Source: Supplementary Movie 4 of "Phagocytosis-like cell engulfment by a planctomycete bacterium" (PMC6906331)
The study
The authors describe 'Candidatus Uab amorphum', a planctomycete bacterium from surface seawater of Palau, kept in culture together with other bacteria. They examine its cell structure, movement, genome and interactions with other microbes, using light, fluorescence and electron microscopy.

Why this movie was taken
It is a co-incubation experiment. Escherichia coli carrying the green fluorescent protein AcGFP1 were added to 'Ca. Uab amorphum' in a glass-bottomed dish and filmed immediately on a confocal microscope. Green is AcGFP1, made only by the E. coli, which are rods; the grey image appears to be transmitted light. 'Ca. Uab amorphum' has no label; its cells are flat, round or oval, usually about 4–5 µm across, sometimes up to 10 µm. Whether unlabelled bacteria from the culture are also present is not stated. Single panel, no drug treatment mentioned. Time-lapse played at 600× real speed; frame interval and total duration are not given and no clock is printed. Scale bar 5 µm.

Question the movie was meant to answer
How do the 'Ca. Uab amorphum' cells and the labelled E. coli interact, and where is the green signal over time?

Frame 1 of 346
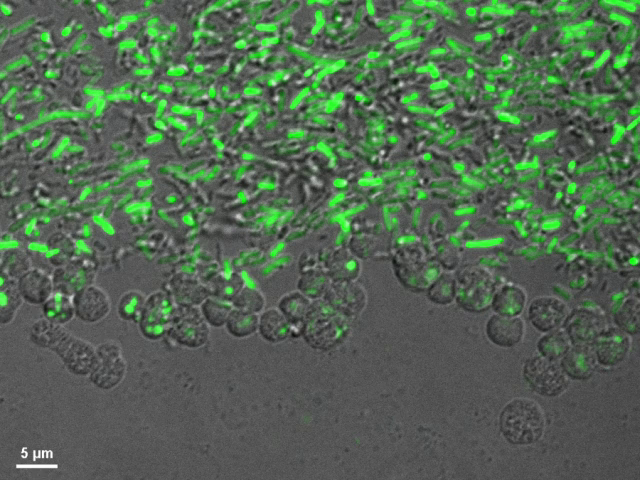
Two bacteria meet here. *E. coli*, a rigid-walled rod that feeds on dissolved nutrients, forms a dense bank; 'Ca. Uab amorphum', a much larger planctomycete, lines its edge in clusters. Most bacteria cannot take in whole cells because a stiff envelope prevents it, but planctomycetes are known for unusually infolded membranes. The experiment therefore asks whether these cells merely touch the *E. coli*, kill them from outside or bring them inside. AcGFP1 is made only by *E. coli*, so signal within a planctomycete outline would be *E. coli*-derived material, and its later rounding, spreading or fading could report breakdown.

The encounter is already under way. Most labelled *E. coli* in the bank keep their rod shape, suggesting largely intact cells, while dark rods among them are either weakly expressing *E. coli* or other culture bacteria. Several planctomycetes bordering the bank contain compact, rounded spots or diffuse patches of AcGFP1, whereas the isolated cell and a waisted, elongated body farther out, which could be a dividing or stretched planctomycete, show almost none. That pattern fits uptake by cells in contact with prey, probably begun before recording. One frame cannot exclude *E. coli* lying above or below these flat cells, so following individual rods across the planctomycete margin will be the real test.

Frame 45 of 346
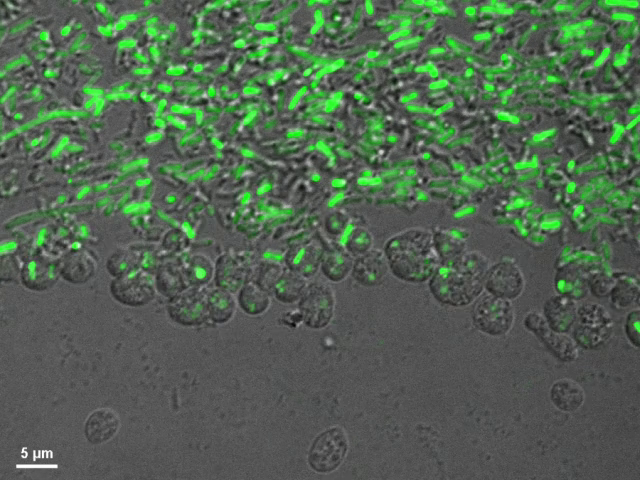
The planctomycetes are grazing the *E. coli* bank from its edge. Rods deep in the bank keep their positions and brightness, so these *E. coli* are hardly moving and bleaching is slight. Rods at the contact zone vanish, and the planctomycete line advances by about 4 µm, nearly one cell diameter, arguing for local removal rather than a killing factor spreading through the bank.

The planctomycetes are soft, motile and apparently dividing. The waisted body at the left narrowed to a neck and was replaced by separate cells within two frames; soon a cell at the right flank lengthened, became a dumbbell and gave way to separate cells. In other work on this species, the two poles crawl apart on a surface until a thin thread between them breaks (PMC11481906). Another cell at that flank is now drawn out and pinched.

Roughly one roaming-cell sighting in six carried a compact AcGFP1 spot inside its outline, well clear of the bank, which makes chance overlap unlikely. Cells at the front hold rods, round spots and diffuse patches, probably prey at different stages of breakdown: one small cell at the left stretched around a rod-shaped body that then shortened into rounded bodies.

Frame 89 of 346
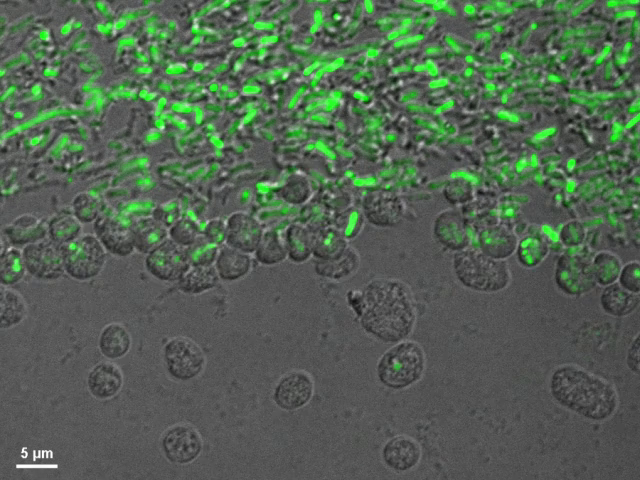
The planctomycetes keep eating into the bank, but unevenly: their outer margin moved forward by about 2 µm on average, mostly at the right flank, and hardly at all in the centre. They removed a long, dim filament at the bank's edge piece by piece; its bank-facing stretch went first, and its last dim pieces now lie within planctomycete outlines. Rods a few micrometres deeper stayed in place, which supports removal by contact.

The case for uptake is stronger. Cells on the front's open side, clear of the bank, held whole rods and bright round spots inside their outlines, several per cell at times. Rods seem to be taken in largely intact and probably then compacted and degraded, although AcGFP1 can also dim in an acidic compartment.

Division accompanies the feeding. A cell carrying the dark clump lengthened, became a dumbbell, drew its neck out to a thread and then separated, while a second cell did the same as it left the front. Large, grainy cells with little signal also pull out of the front, one now with the clump stuck to its side. Most roaming cells are dim, and only one here carries a clear spot. They may have digested their prey, eaten unlabelled bacteria, or not yet fed.

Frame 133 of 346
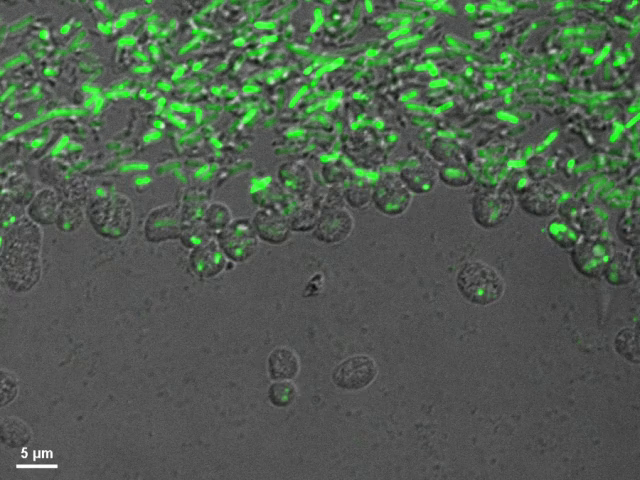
The planctomycetes now work into the bank as a ragged line, advancing by about one to two cell diameters toward the centre while the right flank lags. Rods at the contact zone are gone, yet *E. coli* just beyond stay in place and bright, so removal still depends on contact.

In one cluster, cells clear of the bank carry several bright AcGFP1 bodies that shift and change in number and shape. A boxy, elongated cell there encloses a dim rod along its long axis, as if a soft envelope had stretched around prey. A large, intensely bright sphere stayed within the margin of one front cell for many frames, then was gone from one frame to the next. It was probably a wall-weakened, rounded *E. coli*; bursting, sudden quenching or movement out of focus could each explain such an abrupt loss better than slow digestion.

In the open area a large, dim oval cell lengthened, became a dumbbell, drew its neck out to a thread and separated, another apparent division. The dark clump is now free after touching different cells, so it is probably debris clinging temporarily to sticky surfaces. Roaming cells came and went quickly, and two of those now present carry clear spots, consistent with some fed cells leaving the front.

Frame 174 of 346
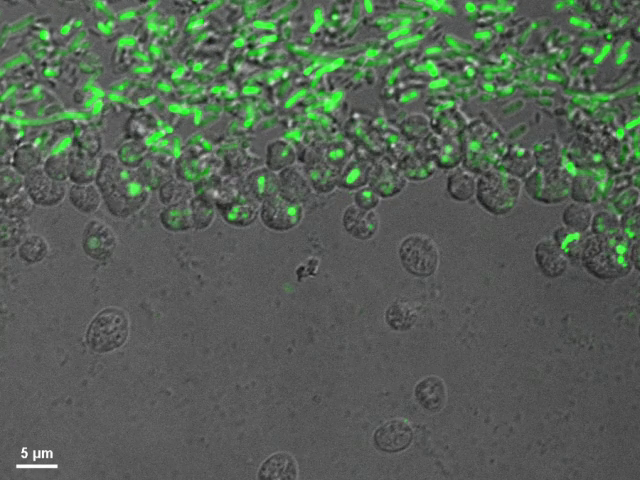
The planctomycetes are massing into a feeding band several cells deep, and its leading side advances roughly another cell diameter while rods at the lagging right flank thin out. They also press on their prey: a long filament on the left, straight and sloping before, is bent flat above the arriving cells. A second group has reached the bank's far right corner, where round planctomycete margins appeared partway through this interval and nearby rods then disappeared, so the bank is now eaten from two sides.

Compaction inside cells can now be followed. In neighbouring cells that stayed in view and clear of the bank, a long internal rod shortened to a thick ellipsoid and then a bright sphere within a few frames, and another became club-shaped and then oval. At the left, a cell took in a free *E. coli* doublet that it had touched at its prey-facing margin. Loss of wall strength in an internal compartment would round *E. coli* this way.

One roaming cell with a round AcGFP1 body lengthened, became a dumbbell, and pulled its neck out to a long thread before separating; only one daughter kept the body. Division therefore occurs in a cell that has fed, and ingested prey can be shared unequally.

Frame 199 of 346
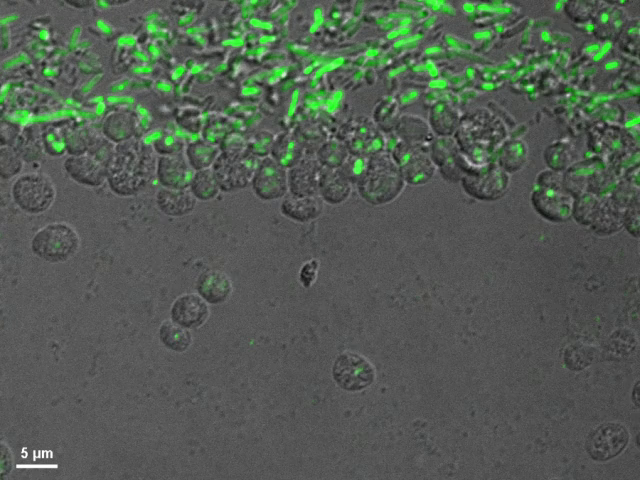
The planctomycetes keep working the *E. coli* bank from more than one side. The main band creeps forward, by less than a cell diameter in the centre, while the cells at the far right corner spread along the far edge, where rods have thinned. Deeper rods in the centre keep their places and brightness.

Ingested prey can lose its signal suddenly. One large sphere inside a front cell on the left stayed bright for many frames, then dimmed and vanished within two or three, while its host stayed in place and held only a few small bodies. The summed AcGFP1 there fell to about a third, so the protein did not simply spread through the cell. Bleaching is an unlikely cause, since free rods stay bright; rupture of the rounded prey with loss or quenching of AcGFP1 fits, and movement out of focus remains possible. Most cells on the open side now carry dim patches or small spots.

Another division is well supported: a broad, dim cell lengthened, became waisted, and then formed two lobes joined by a narrowing neck, followed by separate cells nearby.

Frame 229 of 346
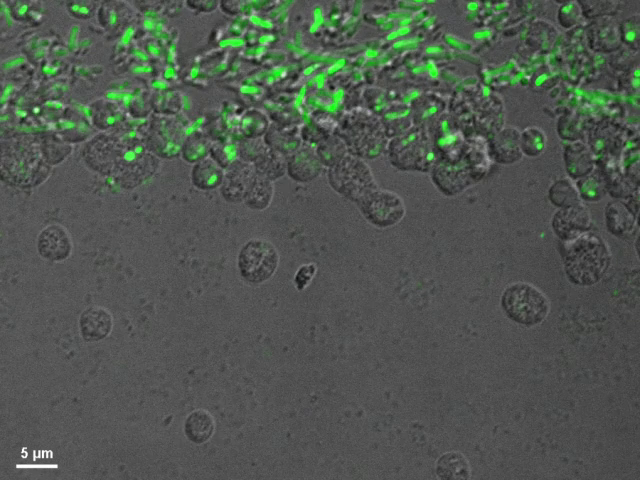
The planctomycetes give the clearest view of uptake so far. A broad cell on the left of the front drew one bright rod, then a second, across its prey-facing margin. Inside the same outline the rods, roughly 2.5 by 0.9 µm, shortened within a few frames into ellipsoids and then spheres about 1.2–1.4 µm wide, shedding smaller bodies, and now lie well inside it. This is engulfment followed by rounding of *E. coli*, as expected if the prey lose the support of their wall.

Just above, planctomycetes buckled the long filament and are now reducing it to dim, broken remnants. Others are spreading through the bank's far edge and right corner, while central rods hold their places.

Two divisions can be followed almost frame by frame in the open area. A large oval cell elongated, waisted, became a dumbbell, drew out a fine thread and separated into two smaller round cells; a second went through the same forms as it left the front. Other work reports this thread-like, surface-dependent division in this species (PMC11481906). Prey would supply material for such growth, but these two cells carry little signal, so here the link to feeding is inferred.

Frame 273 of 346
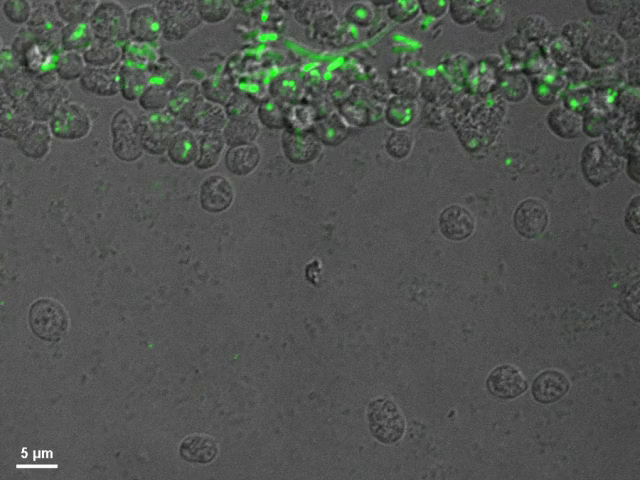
The planctomycetes have turned grazing at an edge into encirclement, and the *E. coli* bank is collapsing. The outer front moved about 7 µm, more than one cell diameter, while planctomycetes fill the left side and line the far edge, leaving a shrinking central patch of bright rods. The bright AcGFP1 area fell by about two thirds, its fastest loss so far. More predators touching fewer prey from several sides would explain this; recruitment from outside the view and division could both supply them, and rods may also disperse. Two large, dim cells near the right flank each lengthened and pinched into dumbbells almost together, one drawing out a thread, so division does continue during the feeding.

The AcGFP1 from the vanished rods has not built up in the planctomycetes. Most hold dim patches, and only some contain compact bright bodies, while the surviving free rods still shine. The signal is therefore probably lost after uptake by digestion, rupture or acid quenching, or leaves with departing cells.

In the centre, long *E. coli* filaments persist, now bowed among planctomycetes; they may be harder to engulf whole. A few tiny AcGFP1 specks lie on cleared ground, possibly uneaten or expelled fragments, so prey need not be completely consumed. Roaming cells remain nearly dark.

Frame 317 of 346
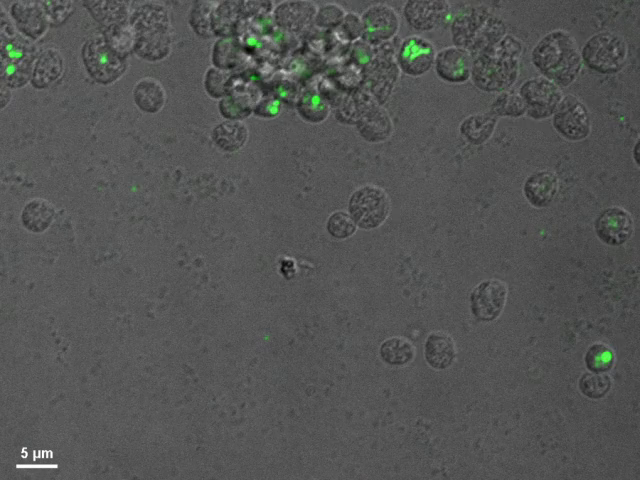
The planctomycetes have almost finished the visible *E. coli* bank. The last bright rods in the centre disappear, and the bowed filaments shorten and fade after most neighbouring rods have gone. Long prey therefore seem only to delay removal, not to escape it.

As prey run out, the flanks of the feeding band thin and break up, while the planctomycetes around the final patch pile into a compact, multilayered mound. More cells roam the open area, and several at the front's edge narrowed to dumbbells and threads, so both dispersal and division add to them. Cells probably linger where prey contact persists and wander off where it ends, though chemical attraction is possible.

Nearly all the remaining bright AcGFP1 is now in rounded bodies within planctomycete outlines, several packed into one cell beside the mound. In the open area, one small cell that hardly moved shows the sequence: a bright rod inside it bent along the curved envelope and then rounded into a sphere that stayed bright. Most other roaming cells stay dim, so signal loss still outpaces accumulation. Roamers also touch and overlap the dark clump, yet it remains outside, so contact alone does not ensure uptake.

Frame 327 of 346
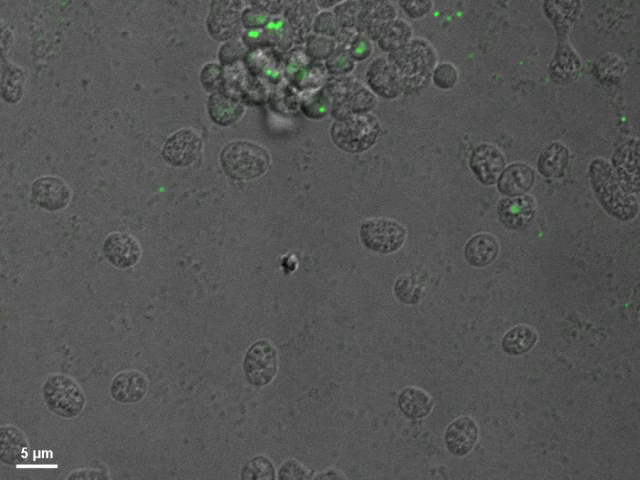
With the *E. coli* bank almost gone, the planctomycetes are switching from massed feeding to dispersal. Both flanks of the band empty and more cells roam the open area, while a compact mound holds on where the last prey were. Cells leaving the band and newcomers from outside the view could both contribute, and so could division.

Most roamers are grainy and nearly dark. The heavily loaded cells beside the mound and at the left flank moved to the edge of the view and are gone, and a loaded roamer approached the opposite edge and disappeared, so departure as well as signal loss explains the fall in AcGFP1. That roamer showed two bodies, then a cluster, then a single bright one, then a cluster again; ingested prey evidently shift and overlap, so body number is a poor measure of digestion. A few AcGFP1 specks remain bright on the vacated glass, probably prey remnants.

At the left flank a large cell lengthened, pinched and drew out a thread between two round halves. At the right flank, another elongated cell became waisted and is now a dumbbell with a narrow neck, not yet separated.

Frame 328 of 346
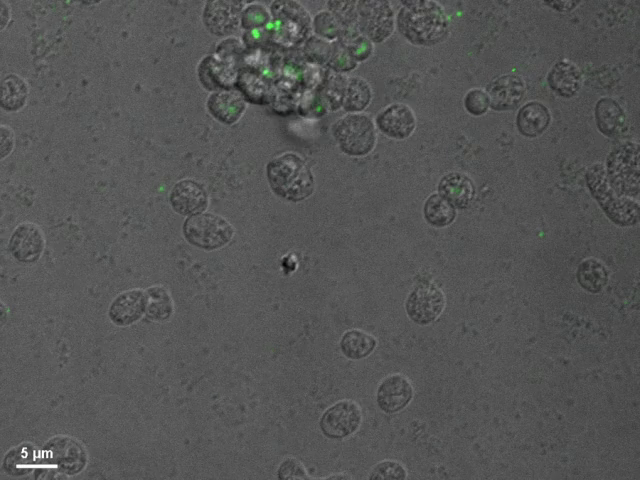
The planctomycetes keep dispersing, and this interval argues against drift as the cause. The dark clump and most isolated AcGFP1 specks stay where they were while roamers shift by a cell diameter or more, so a common flow does not carry the cells; they move under their own power, by an unseen mechanism.

Large, grainy cells peel away from the mound's right side, leaving cleared glass, while its core holds. The bright bodies there keep nearly the same places and brightness over this single step. Contact with remaining prey probably keeps cells in the mound, but carrying prey does not stop a cell from roaming: one cell in the open area holds an AcGFP1 body.

The dumbbell at the right flank is gone. Two separate cells now lie along its axis, one partly outside the view, as expected if the neck broke and the halves crawled apart. After its steady lengthening and pinching, this is probably a completed division, though fast-moving neighbours could have taken those positions. A large cell now touches the specks beside the mound, without clear uptake.

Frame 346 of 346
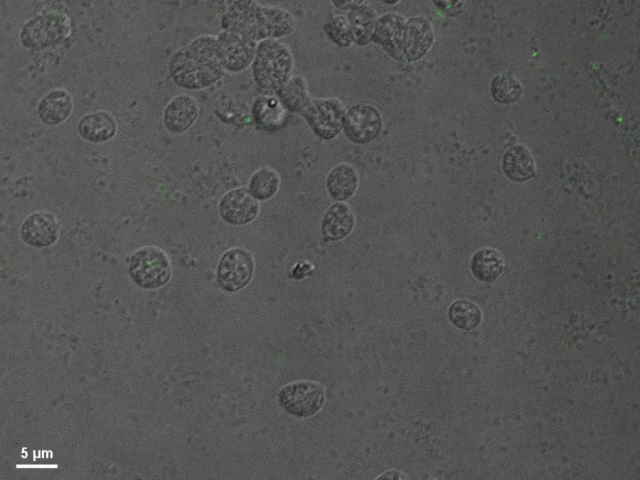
The planctomycetes have finished the visible *E. coli* bank, and their last feeding mound has come apart. It shed cells from its edges, flattened, and shrank to a small knot before becoming a loose chain. No bright *E. coli* rods remain in view, so loss of prey contact probably released the cells.

Cells with bright AcGFP1 bodies appeared at the mound's edge and then in the open area, and at least one crawled to the edge of the view and was gone. Only one roamer now shows a clear, weak internal body. Departure therefore explains much of the signal's fall, with digestion or quenching probably adding to it; some specks on the glass also dimmed, so bleaching or a focus shift may contribute.

Scraps with a little AcGFP1 remain where the mound stood, probably uneaten or expelled prey. Several planctomycetes touched the dark clump without engulfing it, and a narrow-necked cell in the chain could be stretched or dividing. Overall, the movie supports contact-dependent engulfment followed by rounding of the prey inside the cell; how the rounded prey are broken down, and whether a membrane encloses them, is not shown.

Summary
'Ca. Uab amorphum' behaves as a crawling, soft-bodied predator of *E. coli* that also divides while the bank is being eaten. At frame 1, planctomycetes line one edge of a dense *E. coli* bank, and several already contain AcGFP1. By frame 133 their outer front has moved about 11 µm and they hold rods or compact bodies, while deeper rods stay in place and bright, so removal appears to need contact. From about frame 148 they also enter at the far right corner and then spread along the far edge. They bend a long filament and reduce it to remnants by frame 229. Inside cells, single rods shorten into spheres within a few frames, probably because engulfed prey lose their wall support. By frame 273 the bank is a shrinking central patch, and by frame 317 the planctomycetes are piled in a mound around the last prey. They then disperse, and at frame 346 no bright rods and only one clear, weak internal signal remain. Crawling probably brings predators to prey, and loss of contact releases them. Real times cannot be given without the frame interval.

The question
The planctomycetes contact, remove and engulf *E. coli*. AcGFP1 begins mainly in free rods (frame 1), appears as rods and rounded bodies within planctomycete outlines (frames 133 and 229), is mostly internal by frame 317, and has nearly left the view by frame 346. Loaded cells found well clear of the bank make chance overlap unlikely. Single rods can be followed from the cell margin to internal spheres (frames 215–229), and internal rods can be seen rounding (frames 150–160 and 304–315). What remains open is the breakdown. One bright sphere vanished within two or three frames while its host stayed (frames 181–183), which suggests rupture or quenching rather than gradual fading, though a focus change is possible. One optical view cannot prove enclosure by membrane. Digestion, acid quenching, departing cells and late bleaching or focus shift could all contribute to the signal's loss.

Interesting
1. Planctomycetes bend and fragment long *E. coli* filaments, which outlast neighbouring rods in places. Engulfment may exert force and be slowed by prey length. The bending is clear (frames 167–273), but the length effect is tentative. Feeding filamentous and normal *E. coli* of one strain, with a membrane dye, would test it.

2. Planctomycetes mass where prey remain and scatter once prey are gone (frames 317–346), while debris stays put. Contact could arrest crawling, or prey could attract cells chemically. I am confident of the dispersal, not its cause. Tracking cells near live *E. coli*, killed *E. coli*, filtrate and inert beads would separate these.

3. Planctomycetes divide throughout the movie: a cell lengthens, becomes a dumbbell, draws out a thread and separates (for example frames 82–88, 163–171, 208–219, 236–240). I am confident of this, since cells can be followed between neighbouring frames and the same mode is reported for this species (PMC11481906). In one division (frames 163–171) only one daughter kept the AcGFP1 body, so prey can be shared unequally. Whether feeding speeds division is unknown; sparse cells with DNA and membrane dyes, imaged with and without prey, would show it.

